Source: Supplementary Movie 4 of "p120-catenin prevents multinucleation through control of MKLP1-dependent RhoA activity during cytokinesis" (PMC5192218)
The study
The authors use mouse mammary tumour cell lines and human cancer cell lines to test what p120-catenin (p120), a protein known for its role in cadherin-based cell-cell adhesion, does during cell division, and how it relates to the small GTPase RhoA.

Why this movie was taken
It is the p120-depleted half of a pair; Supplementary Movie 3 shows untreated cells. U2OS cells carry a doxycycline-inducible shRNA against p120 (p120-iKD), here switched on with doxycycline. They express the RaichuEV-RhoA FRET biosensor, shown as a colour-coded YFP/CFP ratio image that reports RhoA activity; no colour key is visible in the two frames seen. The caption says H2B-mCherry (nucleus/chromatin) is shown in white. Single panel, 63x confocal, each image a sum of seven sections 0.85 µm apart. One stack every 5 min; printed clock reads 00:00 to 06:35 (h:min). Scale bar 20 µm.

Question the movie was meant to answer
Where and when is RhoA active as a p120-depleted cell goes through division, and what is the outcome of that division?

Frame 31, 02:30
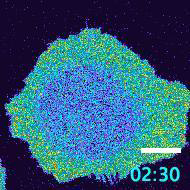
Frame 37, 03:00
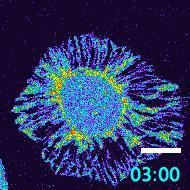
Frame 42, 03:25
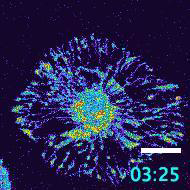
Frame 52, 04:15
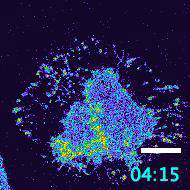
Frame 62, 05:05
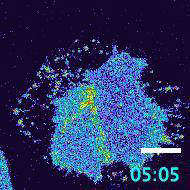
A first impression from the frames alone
High RhoA activity switches poles between frames, and the pole that was high becomes a low-activity bulge. Seen: at 03:40 (earlier notes) RhoA activity peaks at the end beside the thick fibre bundle. At 03:45 that end is a broad low-ratio lobe, the far pole of the other lobe is high and the waist is low. By 03:55 the high zone fills the furrow-facing half of the larger lobe, while the smaller lobe is shrunken and ragged. Known: unbalanced polar contractility can push cytoplasm through an open furrow. The authors' caption already describes oscillating RhoA waves, so the switch itself is not new. Inference: the less explained part is the order, in which a pole bulges after its high-RhoA phase. That could mean cortical rupture or exhaustion at the previously contracting pole, or pressure arriving from the opposite pole. Only one reversal is resolved at 5-min sampling.

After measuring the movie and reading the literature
RhoA activity flips poles in a failing division
In one cell lacking p120, the contraction signal RhoA is high at one end of the dividing cell and five minutes later is high at the other end. The paper already shows these frames as an oscillation, and the movie is too slow to tell whether the change in signal or the change in shape comes first.

What cannot be decided comes first. The distinctive claim, that a pole bulges after its high-RhoA phase, needs RhoA, cortex and lobe volume recorded together at seconds resolution. No movie here offers that. A broader test, whether the actin-bright pole is the small pole in the actin movie, held in only 3 of 12 frames, with no overall correlation.

What is seen is one reversal in one cell. The rounded p120-depleted cell shows no significant difference between its ends in 0 of 6 frames before anaphase exceeding noise. At 03:40 the end beside the thick fibre bundle is significantly the more active; at 03:45 the opposite end is. This is within-frame contrast, so brightness jitter between frames does not explain it.

The first reader's picture needs trimming. At 03:40 a second, smaller hot spot sits at the other end. The low end extends, but its projected area grows only 9% and then 16%. At 03:50 neither pole is strongly high. At 03:55 the small lobe loses 23-41% of its projected area while the large one gains 64-80%, and the high zone is furrow-facing, as described. By then the cell is respreading, so area is a poor stand-in for volume.

The matched FRET control also has one side more active, significantly in 5 of 6 frames from 06:35, but it never changes sign and forms a stable equatorial band. The reversal, not a hot pole, distinguishes the two cells, at one cell each. In the knockdown actin movie the larger pole swaps three times in consecutive 2-minute frames, and the bright pole is the small one during that stretch. Afterwards the lower end is both brighter and larger, which goes against a simple rule. The actin control stays balanced as it furrows. The knockdown DIC movie lurches by eye; its control does not.

The best explanation is a contractile seesaw between poles through an open waist, about 70% likely and inferred. Rupture or exhaustion at a pole remains possible. If the actin rhythm of about 4 minutes applies here, 5-minute frames are aliased and high-then-bulge carries no information on cause.

The source paper reports the event: Figure 4c prints these frames with arrowheads and the text calls them oscillations. Figure 3d and Supplementary Figure 3d show the deformation and alternating actin. Work cited in PMC8490981 links failed polar relaxation to shape oscillations in HeLa cells. Only the unmeasured lag is left.

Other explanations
1. Cortical rupture or exhaustion at the formerly active pole: about 20% as main cause. For: Movie 6 has true blebs from f3, and the weak overall bright/small coupling leaves room for it. Against: at f46 the opposite pole is high as SW extends, which also fits pressure from there. The two can coexist.

2. Ratio artefact (thickness, intensity, motion): about 5%. For: the stack spans about 5 µm of a rounded cell, is summed, noisy and drifts globally; raw channels are unavailable. Against: CFP and FRET bands were split from one 458 nm excitation, 0 of 6 rounded frames show a significant pole difference, and consecutive frames have opposite sign.

3. Ordinary division: about 5%. For: a polar difference itself is normal here. The control's SE side is higher in 5 of 6 frames f80-85 at p below 0.05, so a hot pole is not specific to knockdown. Against: the control keeps one sign in all 9 frames (f77-85) and has a stable equatorial band from 06:40. n is one cell per condition.

4. Respreading: explains part of the area change at f48 and later; does not explain the reversal.

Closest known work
PMC5192218 (source, opened): the nearest. Same cell and frames, oscillation reported and drawn. Left over: only the activity-to-shape order, which is untested.
PMC8490981 (opened at matching passages): says, citing Sedzinski et al. 2011 (Nature), that in HeLa cells failed polar relaxation leads to ring instability, cell shape oscillations and only sometimes cytokinesis failure. Same kind of mechanism; different perturbation, and no p120. Sedzinski itself was not opened.
PMC8065111 (opened at matching passages): polar gamma-actin must be depleted for cytokinesis, and it cites the same work. No RhoA FRET in the passages read.
Other hits were seen only as titles and openings.

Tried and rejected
- Hue-based ratio: dominated by speckle; replaced by LUT projection.
- First body masks: lost low-ratio cytoplasm from about f49; redone at four settings. Areas from f49 on remain mask-dependent and are not used.
- First GFP-actin mask: included haze and showed almost no area change; it came out against the seesaw but missed constrictions plainly visible in a check. The tighter mask finds them.
- General actin antiphase (bright pole = small pole): rejected for Movie 6 as a whole, 3 of 12 frames.
- Clean single-pole switch: rejected, a second focus at f45.
- Hot pole as knockdown-specific: rejected, the control has a lasting pole difference.

